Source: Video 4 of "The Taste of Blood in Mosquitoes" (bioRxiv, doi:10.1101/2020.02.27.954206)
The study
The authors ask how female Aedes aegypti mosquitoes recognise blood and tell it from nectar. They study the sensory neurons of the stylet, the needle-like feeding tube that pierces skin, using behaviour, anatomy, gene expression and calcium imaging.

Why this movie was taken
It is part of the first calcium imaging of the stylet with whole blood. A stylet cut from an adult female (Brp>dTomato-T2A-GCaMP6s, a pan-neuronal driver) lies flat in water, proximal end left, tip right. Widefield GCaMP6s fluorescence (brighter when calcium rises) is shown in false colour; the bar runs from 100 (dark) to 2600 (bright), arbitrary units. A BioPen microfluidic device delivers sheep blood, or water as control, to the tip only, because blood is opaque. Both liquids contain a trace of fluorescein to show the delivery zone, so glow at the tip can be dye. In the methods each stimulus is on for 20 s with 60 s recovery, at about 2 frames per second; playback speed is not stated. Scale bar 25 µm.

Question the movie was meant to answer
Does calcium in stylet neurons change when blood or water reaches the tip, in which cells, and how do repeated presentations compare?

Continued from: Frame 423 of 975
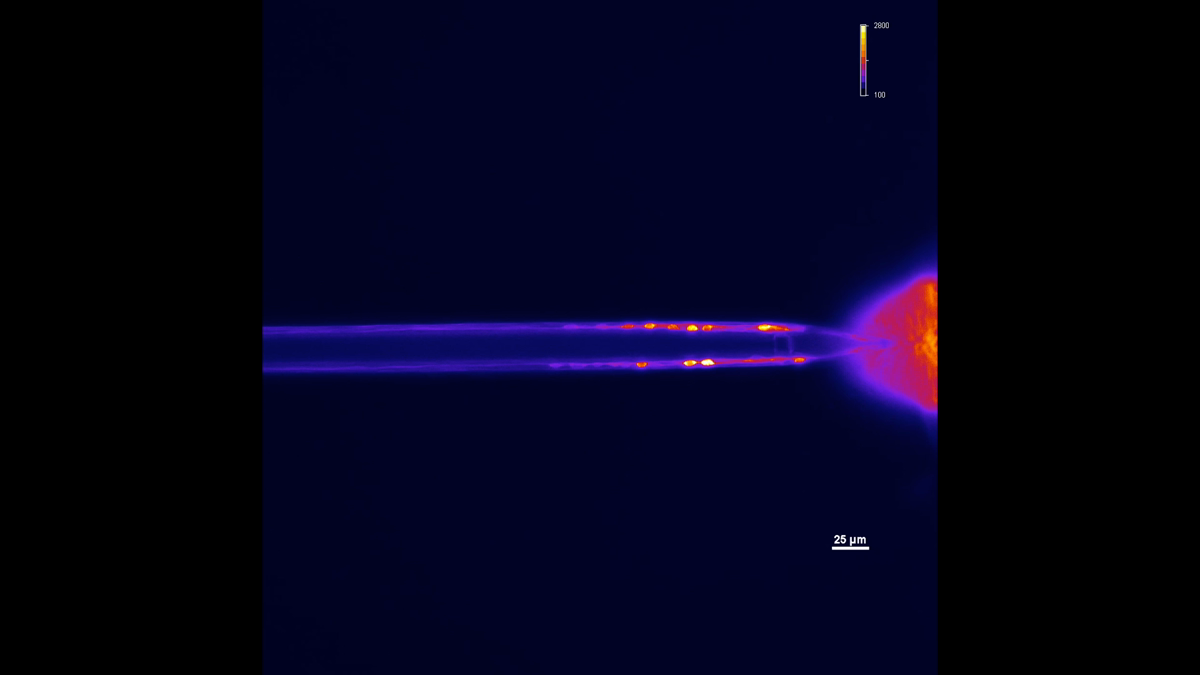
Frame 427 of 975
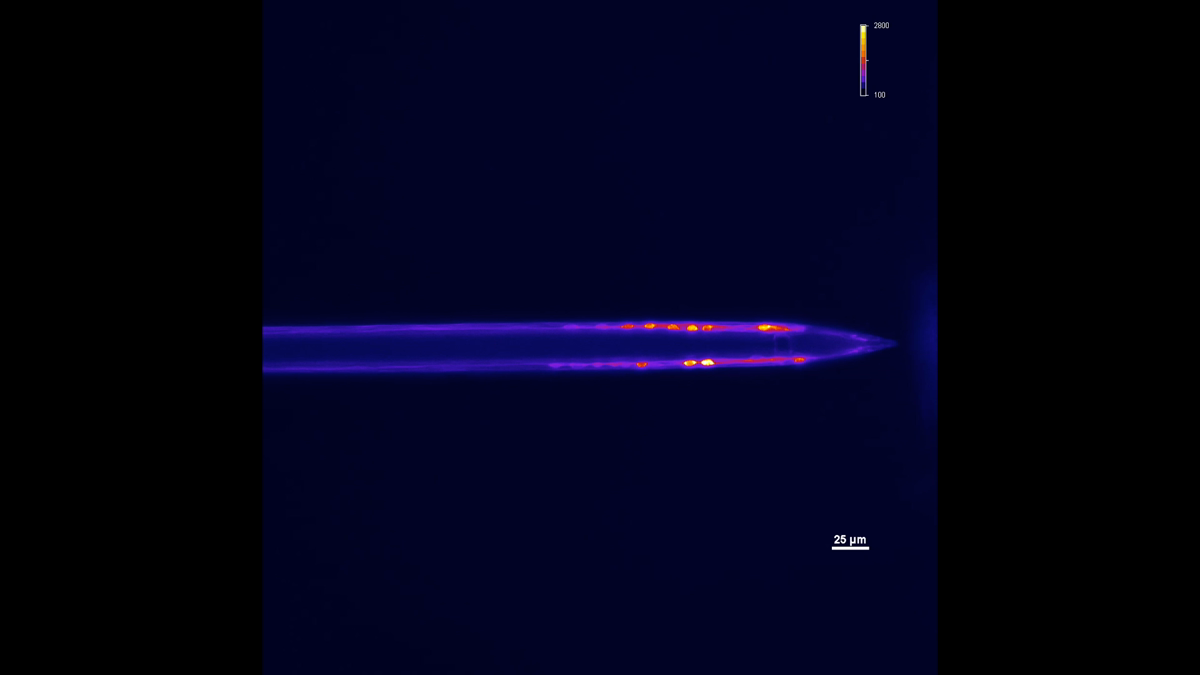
As blood is withdrawn, most responding neurons begin to lose calcium, but the adapted ones briefly gain it: an off-response. The plume retreats and is almost gone within four frames, about 1.6 s at 0.4 s per frame. The distal member of the adjacent pair stays near the top of the scale and the strand running distally from it persists, so these signals outlast the dye and come from the cells. The lag is expected from calcium clearance and slow GCaMP6s decay, so it does not show continued firing.

At the same moment several somata that had faded during the pulse brighten together, in both rows. The clearest lies about 205 µm behind the tip in the pair's row and rises by about a fifth; the early responder about 150 µm back in the opposite row rises by about 8%. Losing dye light could not brighten cells, and their sustained neighbours dim at the same time, so a shared optical change is unlikely. Release from adaptation or inhibition, or a reaction to water returning at the pores, could cause it. Larval *Drosophila* taste neurons also show OFF responses (PMC8709573).

As the plume retreats, its glow becomes grainy with dark specks, probably red cells excluding fluorescein, consistent with whole blood at the tip.

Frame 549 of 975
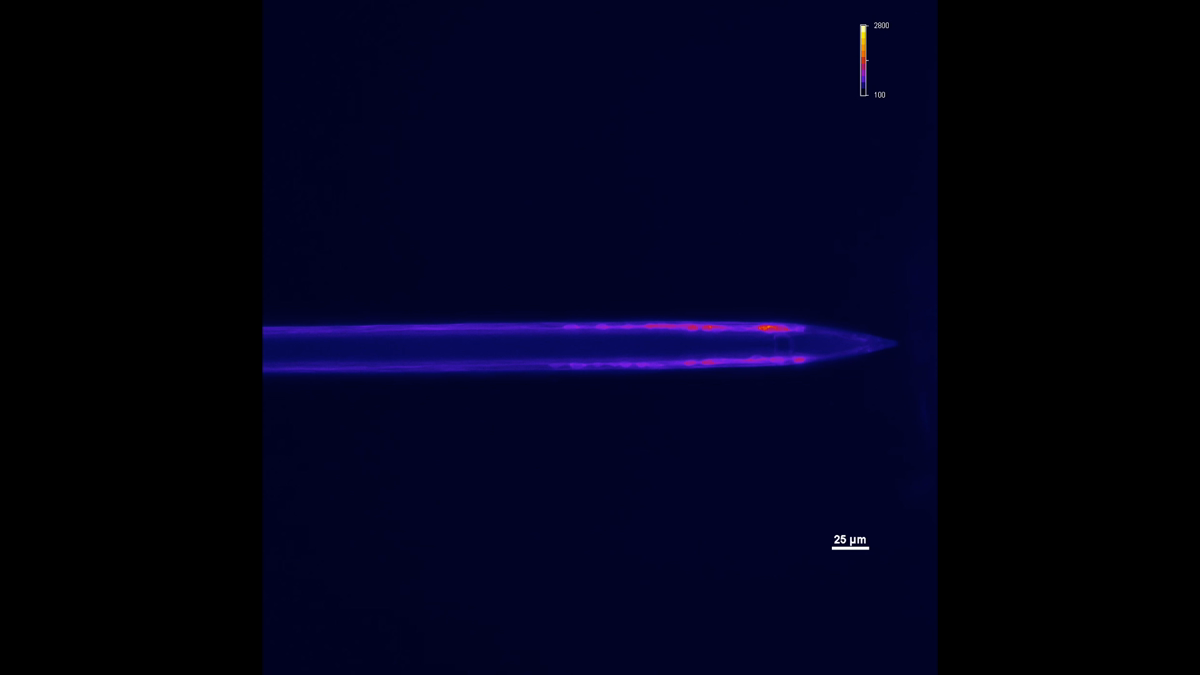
The blood-responsive neurons clear their calcium and return to rest, so the excitation depended on blood rather than marking damage. The brief off-response of the adapted cells also fades. Most somata in both rows have fallen sharply within about 10 s, at 0.4 s per frame. The strongest adjacent pair, especially its distal member, is still raised then and nears baseline only by about 18 to 20 s; the strand running distally from it fades too. Pumps and exchangers probably remove the calcium once the receptor current stops. Because neighbours with the same reporter fall sooner, GCaMP6s decay alone is a poor explanation for the pair's lag. A larger calcium load, lingering blood or brief continued firing could add to it.

The brightest distal soma or cluster and the most distal soma of the opposite row do something different: about 15 to 19 s after blood leaves, both reach a low some 15 to 20% under their pre-blood level, then creep back up over the last half-minute or so. This suggests an undershoot, perhaps from afterhyperpolarisation or overactive calcium extrusion. Most other somata do not dip this way, which makes a focus shift less likely, and photobleaching would not produce the recovery. The responders are now quiet enough to test a second blood pulse.

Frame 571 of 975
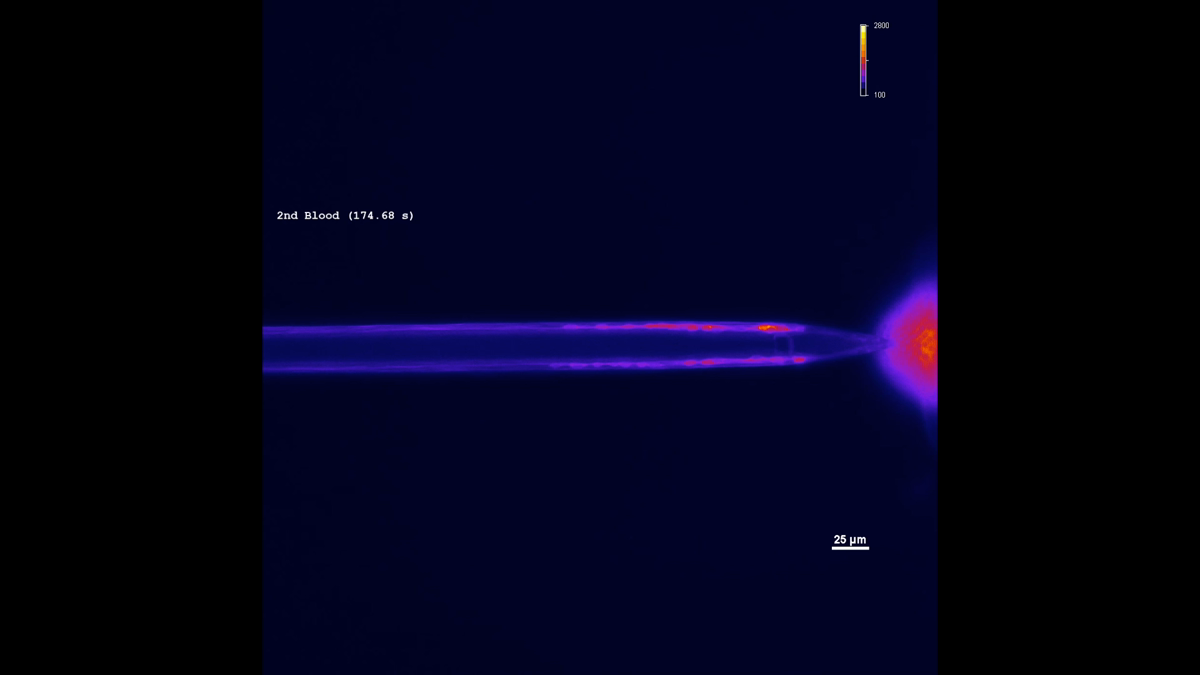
The stylet neurons enter the second blood pulse from a quiet baseline, and blood has only just reached the tip. The earlier responders stay recovered until delivery; only the two undershooting distal somata still creep upward, by a few percent. The plume then appears abruptly and bathes about the last 10 to 15 µm of the tip; its mottled core probably reflects red cells excluding fluorescein.

Calcium is just beginning to rise. The soma about 150 µm back, the proximal somata of the opposite row and the brightest distal soma are up by roughly 5 to 15%, while the strong adjacent pair has barely moved. The leading cells are thus largely those that led the first response, which fits a fast class of blood responder rather than chance exposure. The small size of the rise is not yet evidence of desensitisation: solutes must enter the pores, receptors depolarise the cells, and calcium then build up.

The label's unchanging 174.68 s again reads as a stimulus onset time, and its distance from the earlier labels keeps frames near 0.4 s apart.

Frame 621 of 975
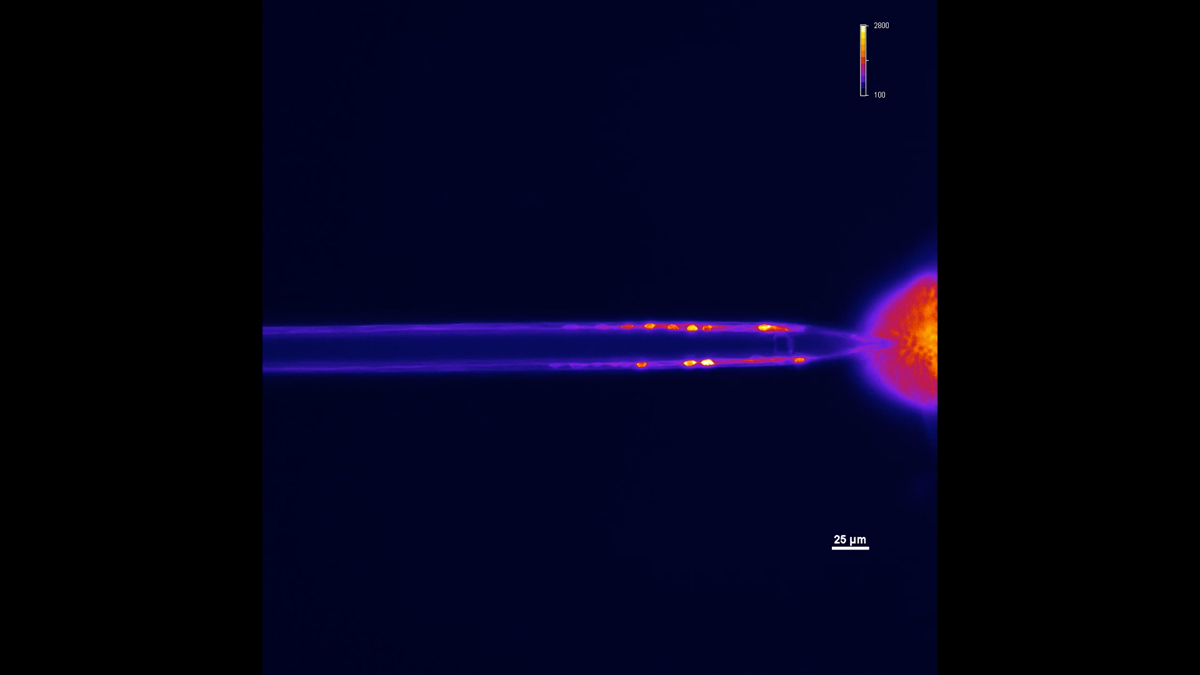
The stylet neurons respond to blood a second time, through largely the same cells, but the fast-adapting ones respond less. Within about 4 s at 0.4 s per frame the adjacent pair is rising steeply, its proximal member ahead; its distal member later reaches the top of the scale and stays there while blood bathes the tip. The brightest distal soma rises early and then eases, and the soma about 140 µm back in its row climbs throughout. These sustained and slow cells rise about as far as before, although saturation hides any small change in the brightest.

The soma about 150 µm back and the proximal somata of the pair's row, which dim during the pulse as before, reach only about 60 to 70% of their first rise, well below saturation. A full recovery of resting signal therefore did not restore their whole response: partial desensitisation is likely. Weaker initial exposure could contribute, because this plume covers only about 12 µm of the tip at first, against about 30 µm before, and spreads back later.

Selective recruitment, repeated after the first recovery, fits stable differences in receptors or sensillum access. The strand running distally from the pair is brighter too, probably dendritic calcium. The label has gone but blood remains, so recovery has not begun.

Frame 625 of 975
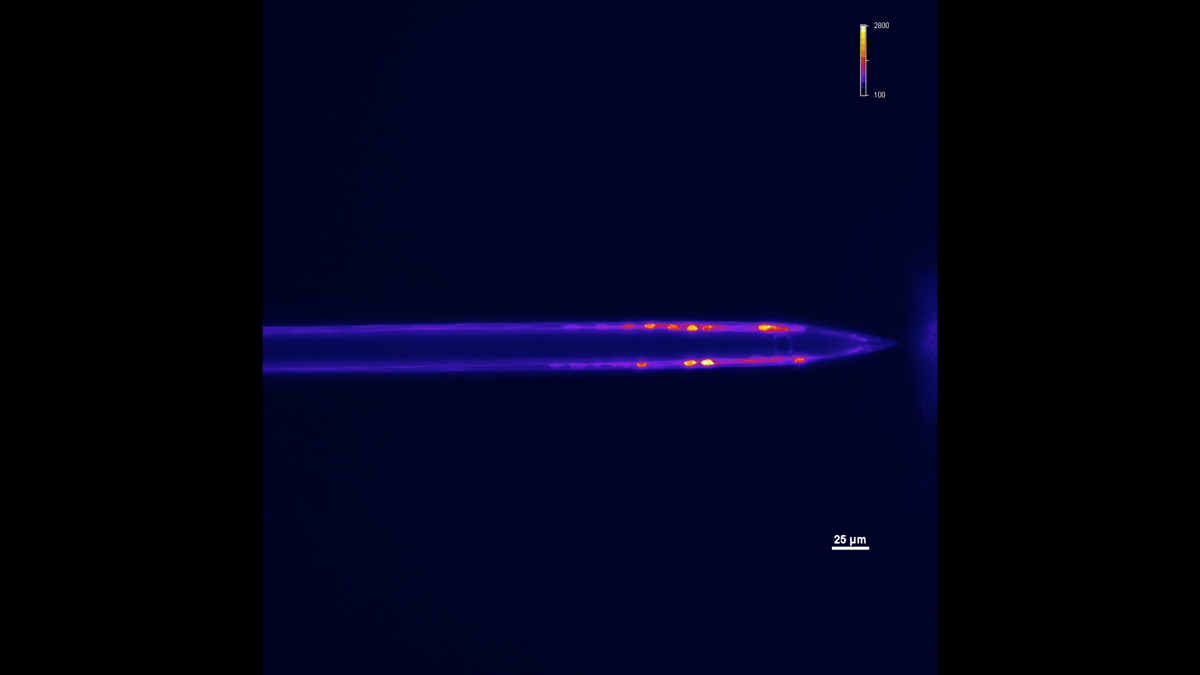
The stylet neurons still hold most of their calcium just after the second blood pulse ends, so the wash has removed the stimulus faster than the cells can recover. The plume thins, then vanishes from the tip within about two frames, under a second at 0.4 s per frame. The distal member of the adjacent pair loses only about 3%, its proximal partner about 4%, while the brightest distal soma and several sustained somata have already dropped by 5 to 10%. That decline belongs to calcium clearance, since sustained cells far from the dye fall too.

The adapted somata again behave differently. The early responder about 150 µm back and a proximal soma about 205 µm back in the opposite row stop falling or edge up by 1 to 3% as blood leaves. This repeats the direction of the first off-response, but so weakly that on its own it could be fluctuation; the more gradual thinning of this plume may have blunted it.

The exposed tip shows faint streaks, possibly dendrites or cuticle, but no bright trapped dye like that after water. Substantial blood left at the tip is therefore less likely, though traces in the pores could persist.

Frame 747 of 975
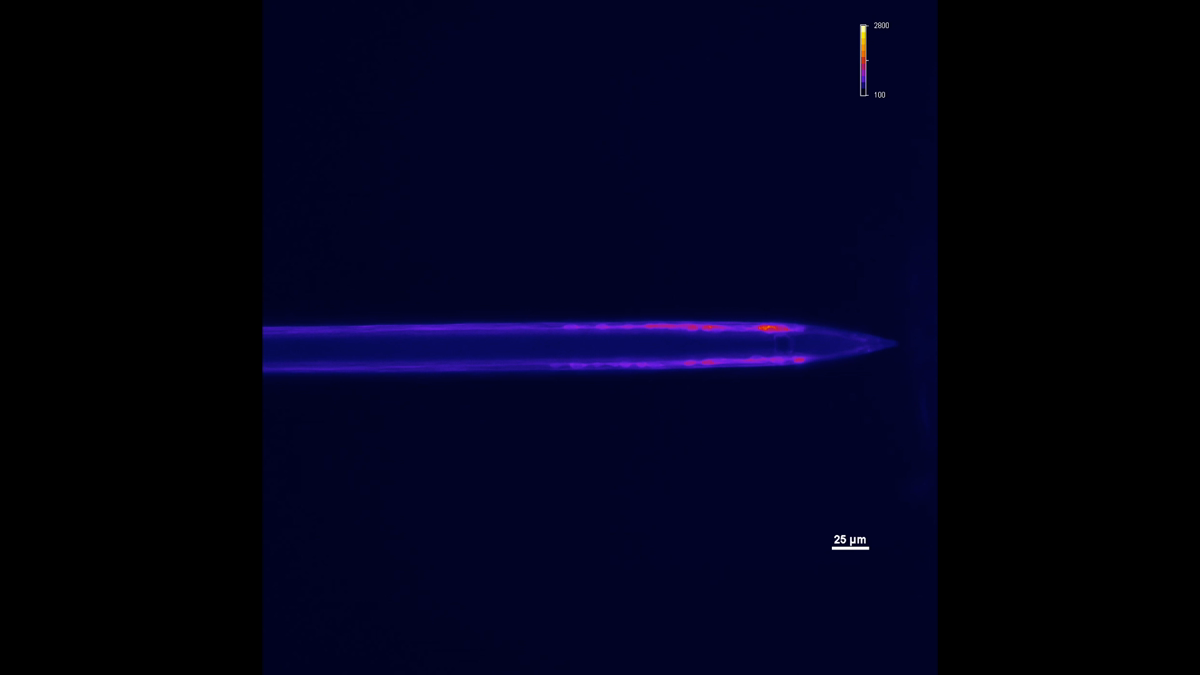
The blood-responsive neurons recover a second time, in much the same order, so these kinetics are probably a stable property of each cell. Within about 8 to 10 s, at 0.4 s per frame, most somata have lost the bulk of their calcium signal and the strand running distally from the adjacent pair has faded. The pair again lags, its distal member longest, nearing baseline by about 19 s. No delayed off-response develops once the decline is under way.

The brightest distal soma or cluster and the most distal soma of the opposite row repeat their undershoot, dropping to a low about 15 s after blood leaves and then climbing back to roughly their pre-pulse level. Repetition after both blood pulses, but not after water, makes random focus drift less likely, although blood could shift the stylet slightly. Afterhyperpolarisation that briefly suppresses tonic activity, or continued calcium extrusion, would fit. If so, these distal cells probably have some resting calcium entry that can be reduced.

One soma about 175 µm back in the pair's row brightens alone by about 8% some 30 s into recovery and fades over several seconds. It is probably a small spontaneous event, showing that these cut-off neurons stay excitable between pulses.

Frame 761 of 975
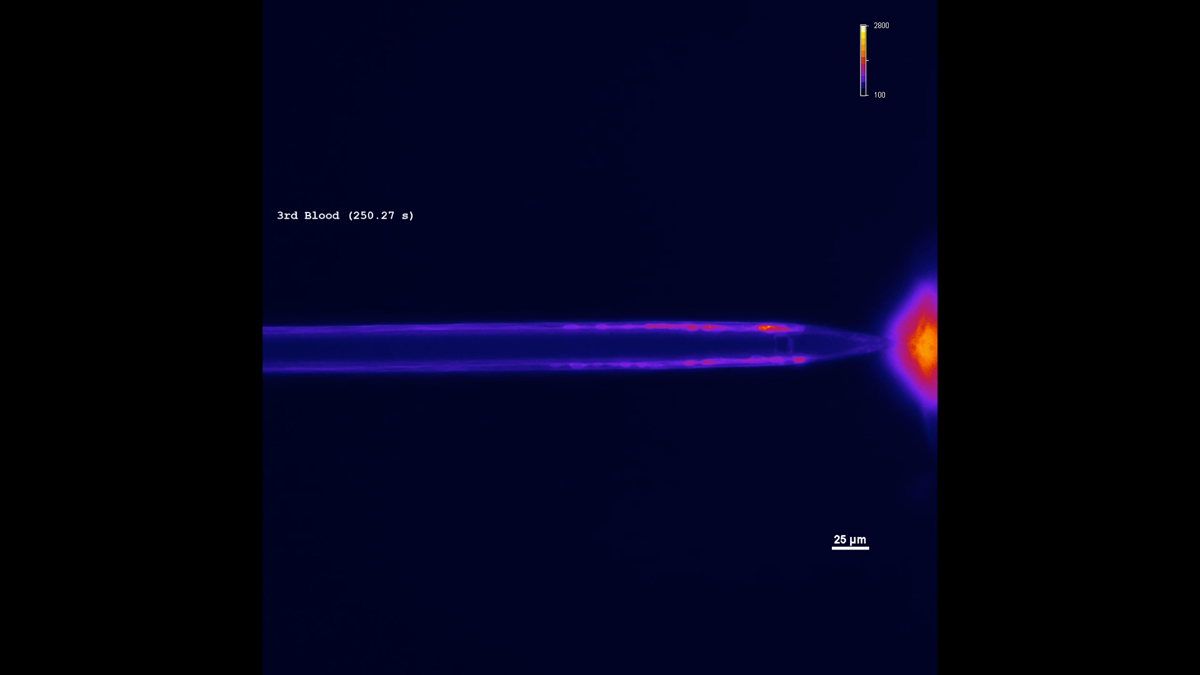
The stylet neurons meet the third blood pulse from rest, and their response has barely begun. Somata in both rows, including the adjacent pair that lagged in recovery, hold steady up to the plume's arrival. The undershooting distal somata have stopped climbing, so they seem to have levelled off; as blood arrives, these two alone edge up by about 4%. No cell is visibly oscillating or rebounding, so any new rise should reflect this pulse rather than leftover activity.

Blood has only just arrived: the plume appears between two closely spaced views, its dense core still beyond the tip and its edge over roughly the last 7 µm. The near-silence therefore probably reflects entry into the pores and calcium build-up, as before, not desensitisation.

The new label, 250.27 s, appears about four frames before the plume, some 1.5 s at 0.4 s per frame. It therefore probably marks the delivery command or intended onset, not contact with the tip; response delays should be timed from the dye.

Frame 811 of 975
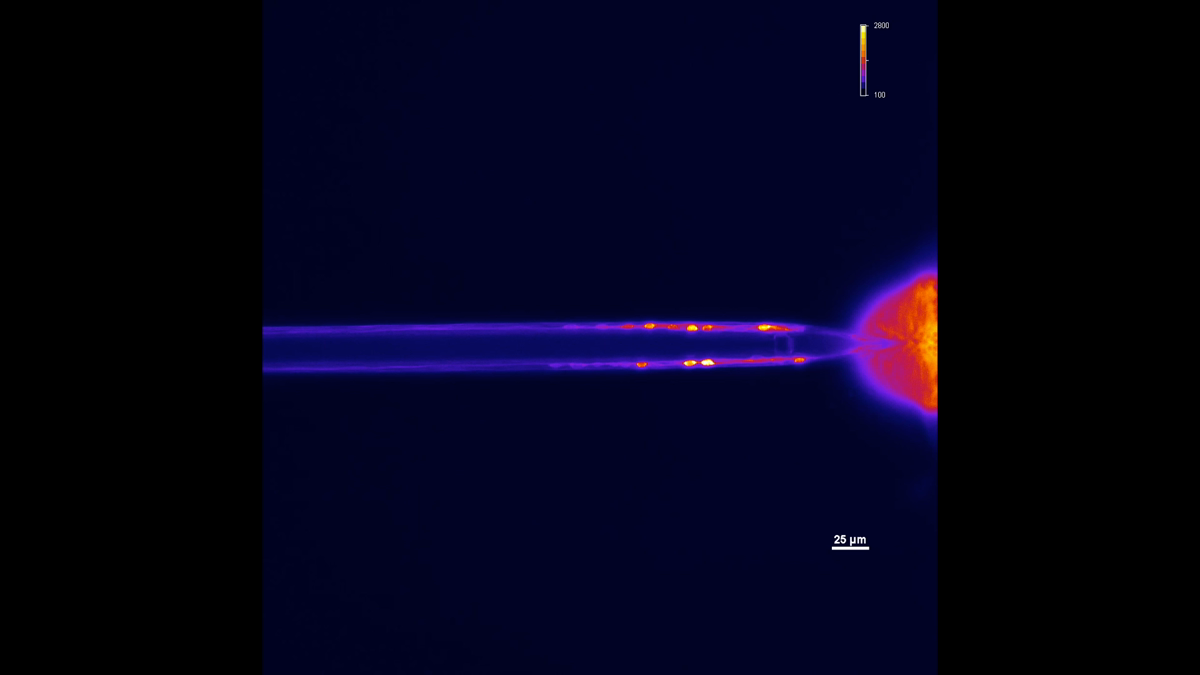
The stylet neurons respond to blood a third time through largely the same cells, and the split between lasting and waning responders deepens. Within about 3 s of the last view, at roughly 0.4 s per frame, the adjacent pair, several somata of the opposite row and the brightest distal soma have all risen. The pair's proximal member leads, then its distal member overtakes it and stays near the top of the scale. The strand running distally from the pair strengthens, while a soma about 175 µm back in their row builds more slowly. These cells, like the slow climber about 140 µm back in the opposite row, rise about as far as in the first two pulses.

The fast-adapting somata fall further behind: the one about 150 µm back reaches roughly half of its first rise, and proximal somata of the pair's row about 35 to 50%. All fade again during the pulse, while blood spreads back to cover roughly 25 to 35 µm of the tip, so shrinking coverage cannot explain the fading; adaptation is more likely. Incomplete recovery of the same process probably explains the weakening from pulse to pulse, though blood again reached only the very end of the tip at first. The brightest distal soma also peaks early and eases slightly.

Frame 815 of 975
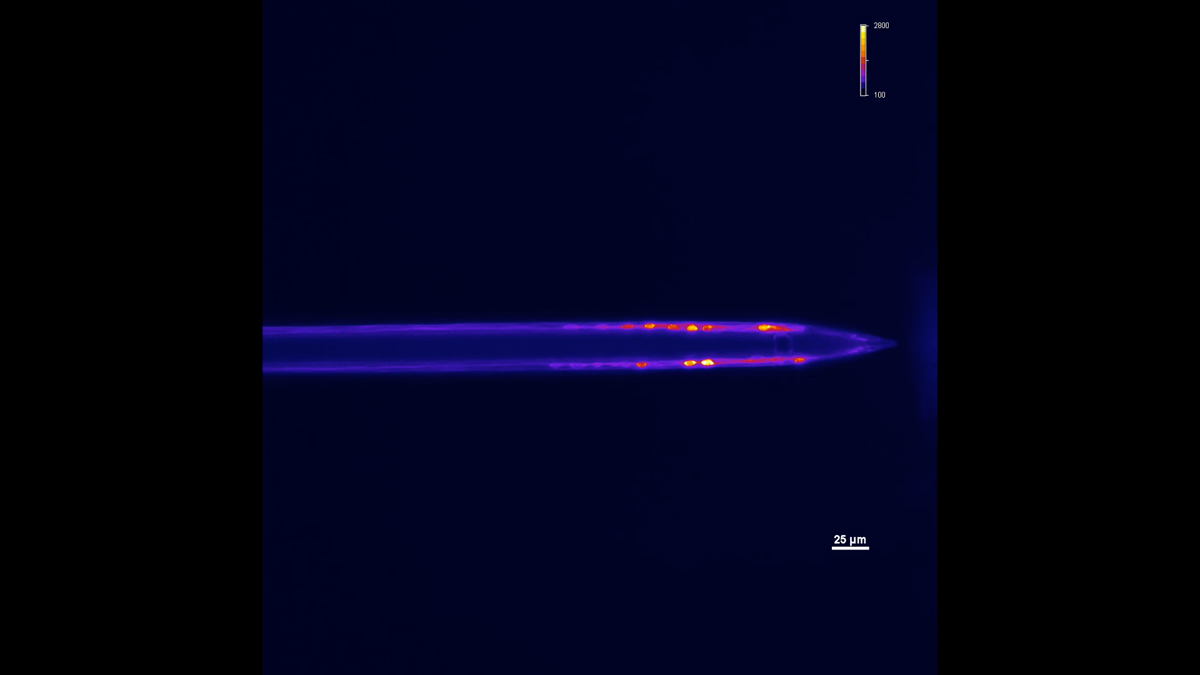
The strongest responders keep most of their calcium as the third blood pulse is withdrawn, while the adapted cells again show an off-response. Blood pulls back to the very end of the tip and is gone within four frames of the last view, about 1.6 s at 0.4 s per frame. The distal member of the adjacent pair stays near the top of the scale, down by about 6%. Its proximal partner, the middle somata of the opposite row and the strand running distally from the pair also dim slightly, the first sign of clearance. In a thin dendrite, the high ratio of membrane to volume would favour quick extrusion, but this change is too small to establish that order.

As these cells dim, the soma about 205 µm back in the pair's row brightens by about 15% and the fast-adapting soma about 150 µm back in the opposite row by about 7%. The same cells did this clearly after the first blood pulse and faintly after the second, so chance fluctuation is unlikely. Their calcium rises both when blood arrives and when it is replaced by water. In *Aedes* legs, ppk301 afferents respond to both water and salt (PMC6597239), so a mixed sensor is plausible here, but release from adaptation or inhibition would fit as well.

The retreating edge again turns grainy, probably from red cells excluding fluorescein, and the clean tip suggests little bulk blood remains.

